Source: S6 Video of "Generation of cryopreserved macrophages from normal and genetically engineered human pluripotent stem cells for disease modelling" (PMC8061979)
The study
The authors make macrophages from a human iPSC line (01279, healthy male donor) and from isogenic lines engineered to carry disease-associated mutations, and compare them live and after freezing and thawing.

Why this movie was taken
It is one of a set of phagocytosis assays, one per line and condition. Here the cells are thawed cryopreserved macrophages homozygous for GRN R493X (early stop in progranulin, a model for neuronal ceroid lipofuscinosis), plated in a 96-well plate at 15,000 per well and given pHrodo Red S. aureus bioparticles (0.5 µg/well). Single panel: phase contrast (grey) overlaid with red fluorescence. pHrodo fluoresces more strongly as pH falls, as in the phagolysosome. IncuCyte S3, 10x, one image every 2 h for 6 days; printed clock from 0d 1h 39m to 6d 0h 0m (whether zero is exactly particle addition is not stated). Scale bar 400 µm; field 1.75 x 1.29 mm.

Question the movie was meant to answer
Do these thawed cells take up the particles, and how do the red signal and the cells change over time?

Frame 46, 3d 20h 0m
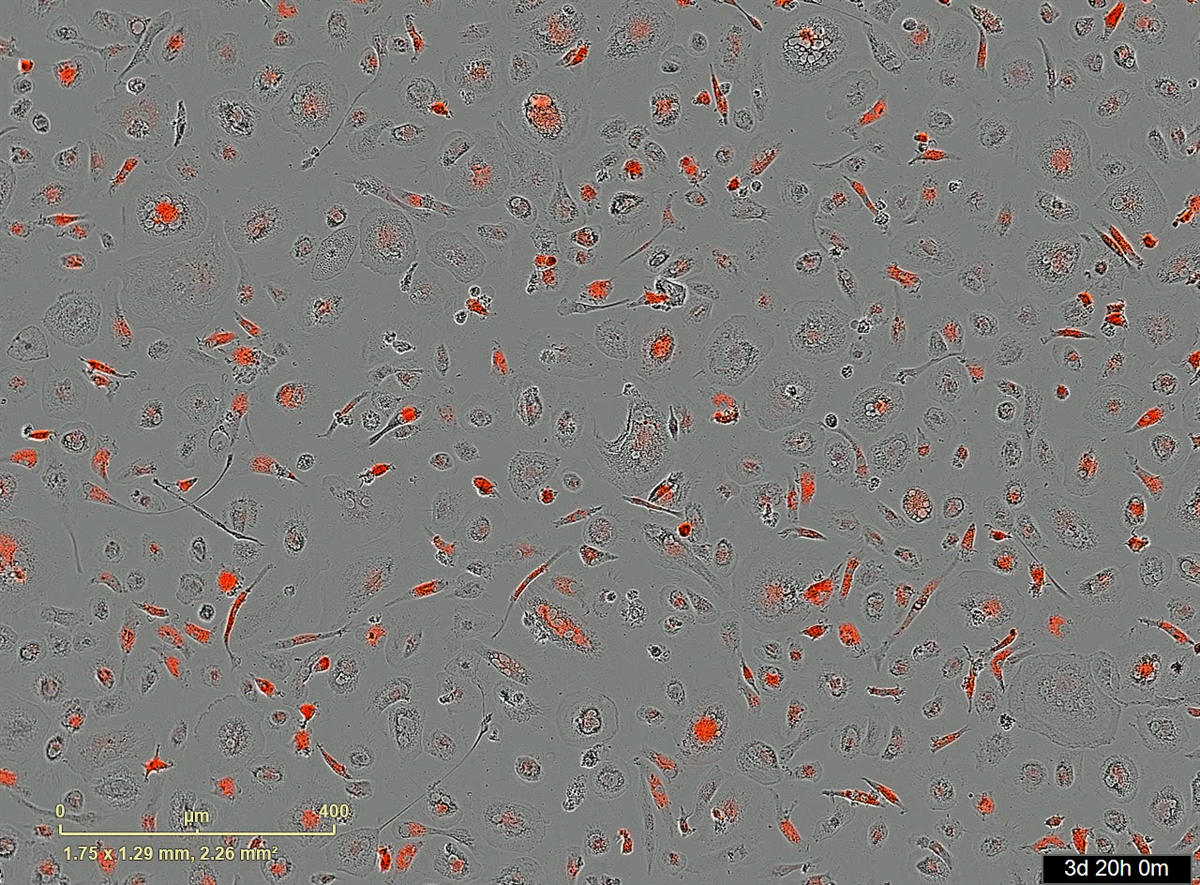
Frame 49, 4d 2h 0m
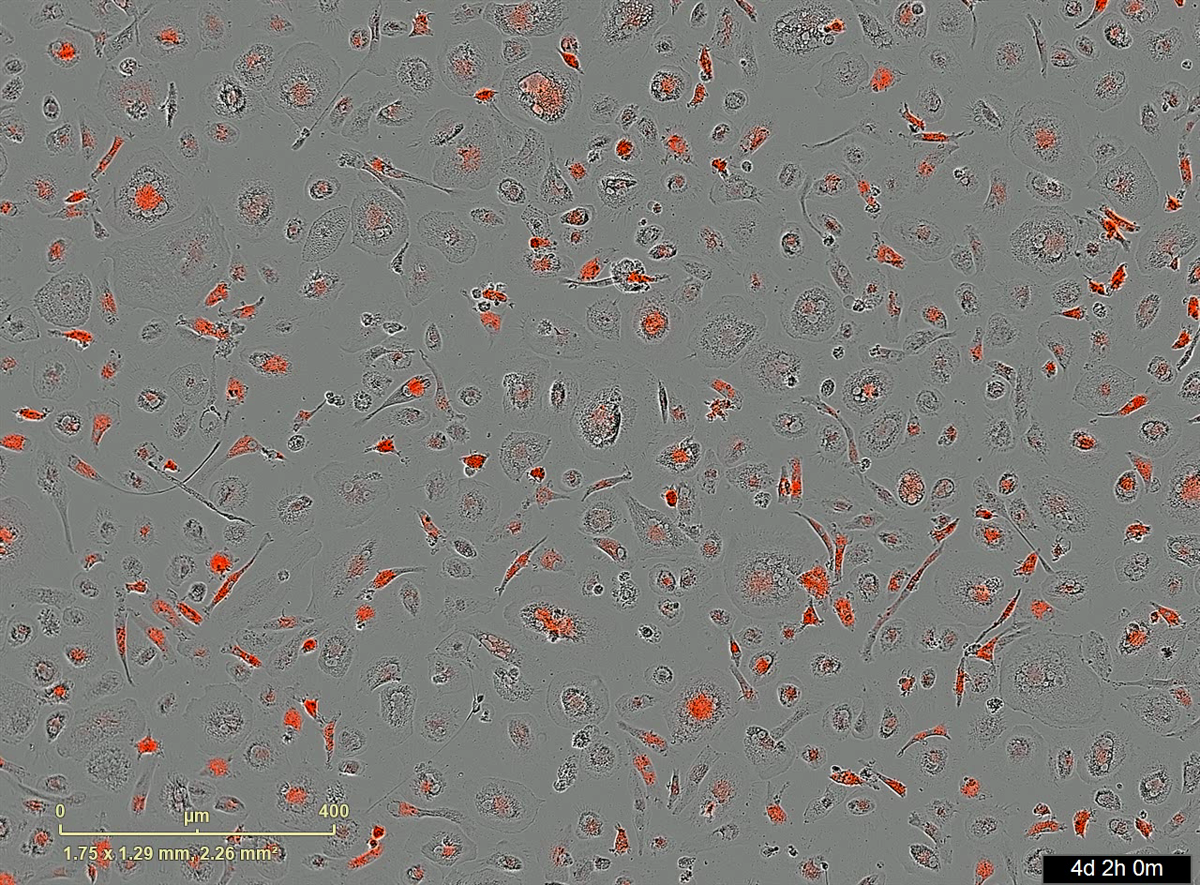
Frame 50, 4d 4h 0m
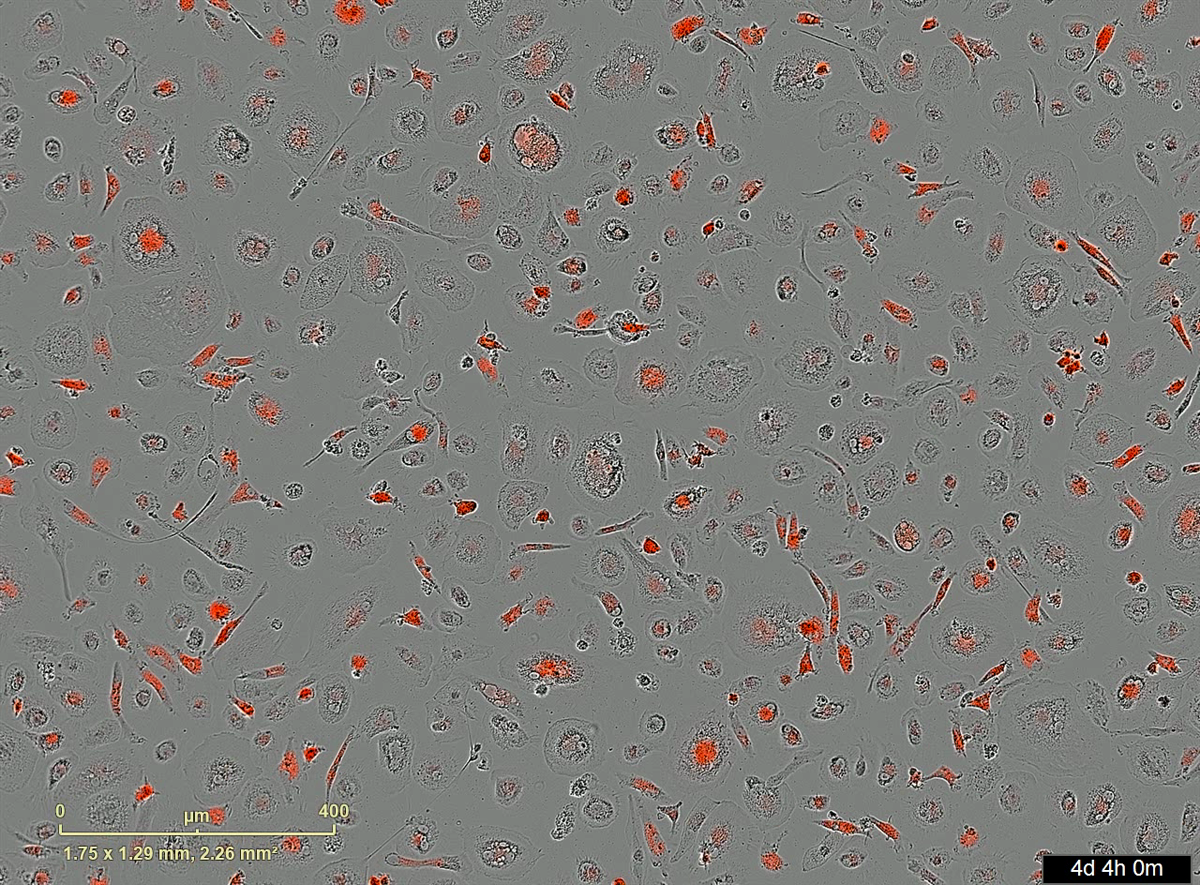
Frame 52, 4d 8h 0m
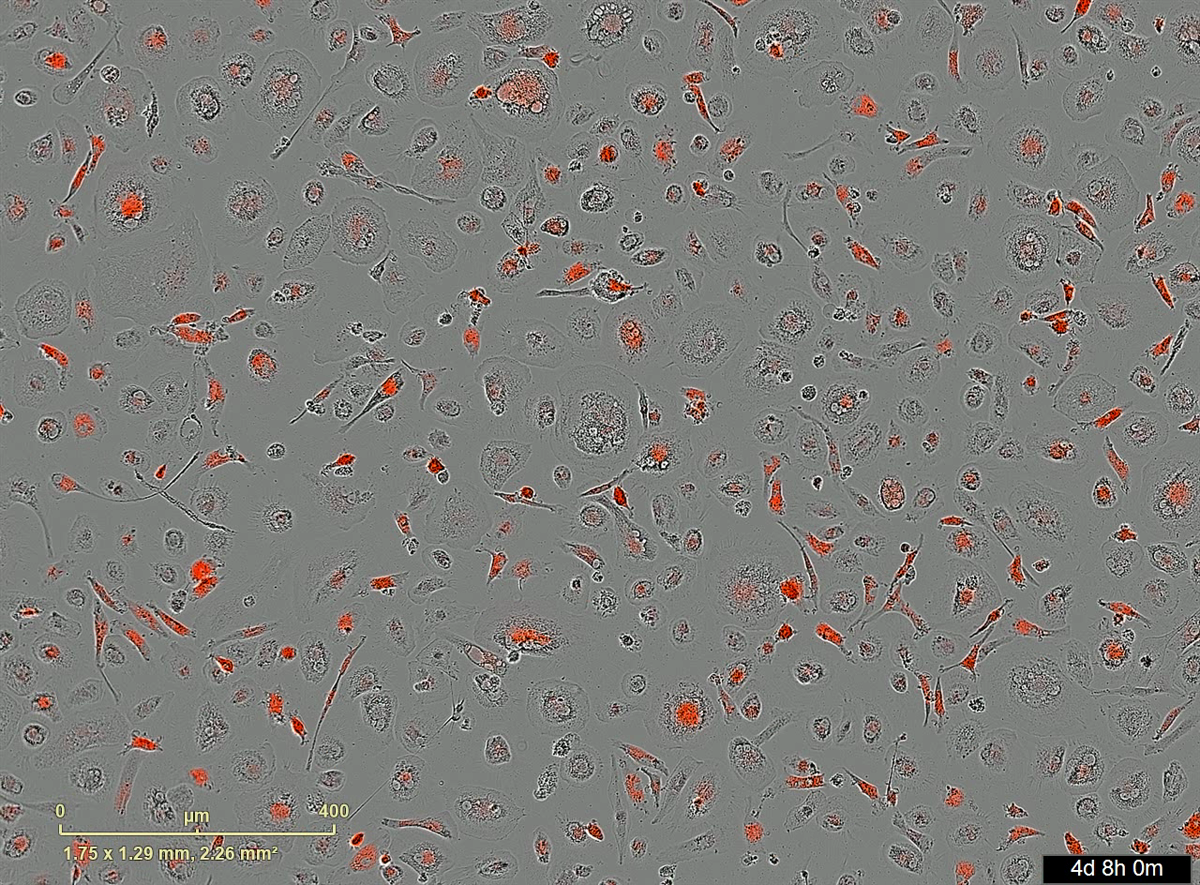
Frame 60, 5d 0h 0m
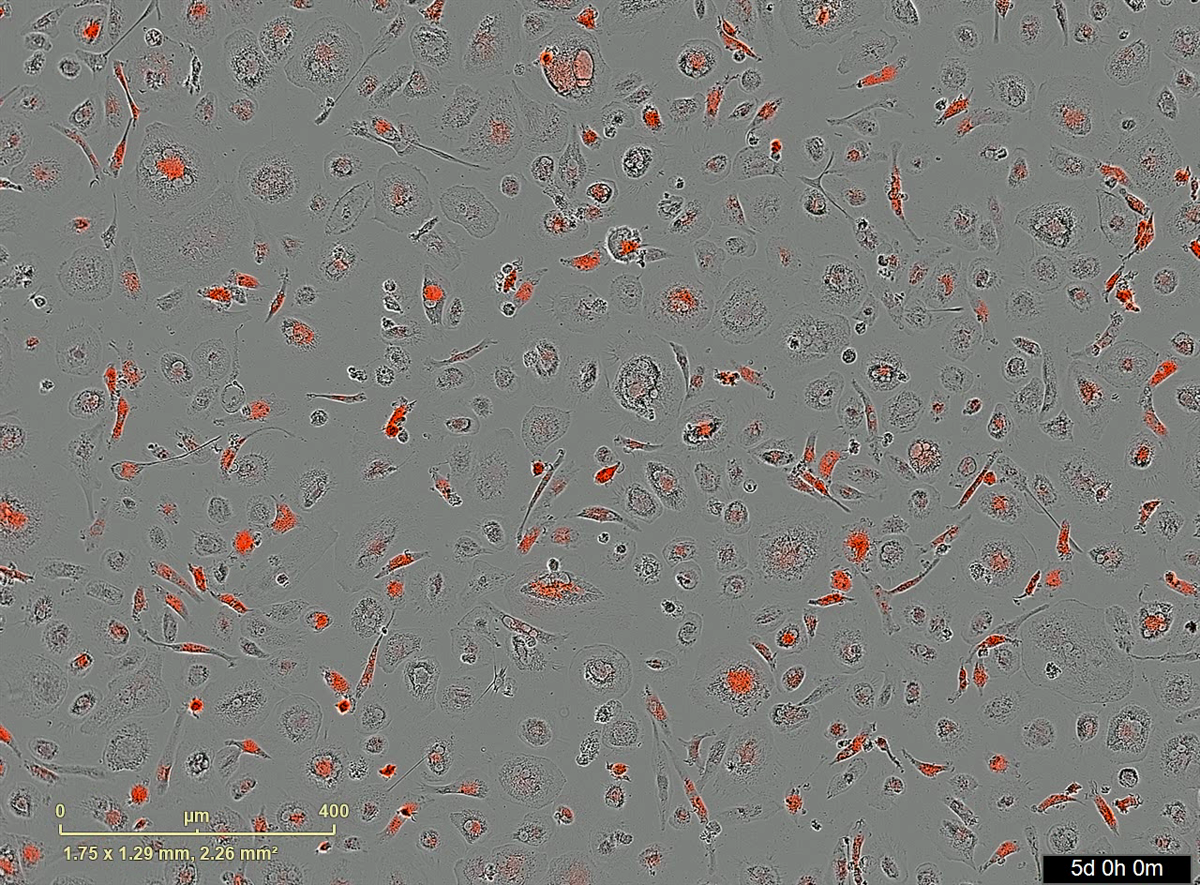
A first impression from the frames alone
Giant macrophage builds a smooth inclusion filled evenly with pHrodo to a sharp edge. Seen: a smooth, sharply bounded inclusion enlarges between about 3d 12h and 3d 16h. By 4d 8h there is a big one and a smaller one; one reaches about 50 µm long by 4d 14h, and one stays distinct and filled through 5d 8h. Most other cells hold pHrodo as grains, and other large cells have inclusions that stay clear and unfilled. Known: a soluble dye fragment spreads evenly in a swollen acid lumen, while intact particles give grains, and progranulin normally supports lysosomes. Inference: phagolysosomes may have fused or swollen into one large acid compartment holding dye released from broken-down particles. This would imply partial digestion and failed fission or resorption of the compartment. A link to GRN loss is a guess because one cell in one genotype shows it clearly.

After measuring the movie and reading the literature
Macrophage vacuole fills with particle dye, then shrinks
Days after eating dye-labelled bacterial particles, one giant macrophage (measured), and by eye one clear and one paler neighbour, held the dye in big smooth bubbles; in the measured cell the bubble's glow was paler when it looked larger and stronger when it looked smaller.

What could not be tested comes first. There is no lysosome marker, z-stack, pH-independent dye or rescued line, and two automated searches meant to compare genotypes failed to find the known case. Mechanism and any progranulin link are therefore untested.

What is seen: a giant macrophage near the top of the field keeps its pHrodo in one granular mass for almost three days. Small smooth red bodies appear at its rim by frames 34-38, and from frame 42 to the end it holds a clean-rimmed, red-filled inclusion, at times with one or two smaller ones. The first reader's observation is real, with an earlier onset. A second cell in the same well goes from several small filled vacuoles to one large one, and a third has paler filled vacuoles. That is one measured cell and two seen by eye; large cells were not counted.

In the measured cell the inclusion goes, unevenly, from 585 um2 at frame 42 to 1363 um2 (50 um long) at frame 58 and 440 um2 at frame 72. Red falls off at its phase rim and is brighter than the granular zone beside it. 'Evenly' is weak: red varies about as much inside the vacuole as in the granular zone, and compression smooths colour.

Mean vacuole red falls as area rises (slope -0.52, 20 serial frames), while granular red does not follow area. This resembles dissolved dye being diluted and concentrated. Several measurements limit that. The slope is half that of simple dilution; integrated vacuole red rises from 18k to 28k and falls to 14k; the cell's total red is flat only to frame 58; red falls across the whole field. Flattening could also mimic swelling. The ellipses were drawn by hand, unblinded.

In four interpretable other movies, viewed by eye on a few late frames, I saw no convincing case, including the live GRN culture; two SNCA giant cells followed over time gave none, one being ambiguous. That does not prove absence. Failed resorption is not shown, because the inclusion shrinks, but it has not gone by the end.

Fig 5 and S4 Fig plot only whole-well red, with GRN and parent curves nearly overlapping after thaw. The nearest opened paper shows macropinosomes shrinking and concentrating dye within minutes; another shows soluble products of digested S. aureus in phagolysosomes. What is left as new is scale and setting in one measured cell: a new case of a known kind.

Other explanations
1) Macropinosome or other fluid vacuole that merged with loaded compartments: equally compatible, not tested; about 20%. 2) Engulfed red cell or corpse as the seed: bright lobes f37-41 and a red tail at f39 leave this open; later growth with falling mean red argues against it as the whole story; about 10%. 3) Out-of-focus red over an unlabelled vacuole or nucleus: red ends at the rim and exceeds the granular zone, and clear vacuoles in other cells look unfilled by eye (not measured); no z-stack; about 7%. 4) Compression/sharpening artefact: affects crispness and evenness, but cannot make a body followed for 30 frames; about 3%. 5) Shape change (flattening) instead of swelling: an alternative reading of the brightness-area relation, compatible with any of the above and not excluded.

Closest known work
Nearest opened: PMC9203271 (passages): mouse macrophage macropinosomes with dextran dye shrink to about 20% volume in 10 min while dye concentration rises about 50%. Same: dye gets more concentrated as a vacuole shrinks, less than volume loss predicts. Differs: fluid-phase dextran, small vacuoles, minutes. PMC9163141 (opened, passages): pHrodo-labelled fixed S. aureus in mouse macrophages; soluble digestion products form in phagolysosomes and can be released outside. Same: particle type and soluble products; differs: release, no giant vacuole. Left as new: only the setting and scale, a particle-dye-filled vacuole of about 50 um over about 2.5 days in human iPSC macrophages, 1 measured cell. Not opened (search openings only): PMC8610251, PIKfyve inhibition coalesces and enlarges lysosomes; PMC2998430, fusion of large Leishmania vacuoles; PMC4675895, giant cells clear large targets. GRN papers from a check were not opened, so a published GRN counterpart is not ruled out.

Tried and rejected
Automated smooth-red-disc detectors failed: neither recovered the known positive, so no counts are used. Automatic rim tracing leaked or undersized at several frames (48-49, 57, 63, 65, 68-72); replaced with hand ellipses. Red CV did not separate vacuole from granular area. Fixed-content dilution (slope -1, constant integrated red) was tested and not met. SNCA giant cells as repeats: 0 of 2 convincing.

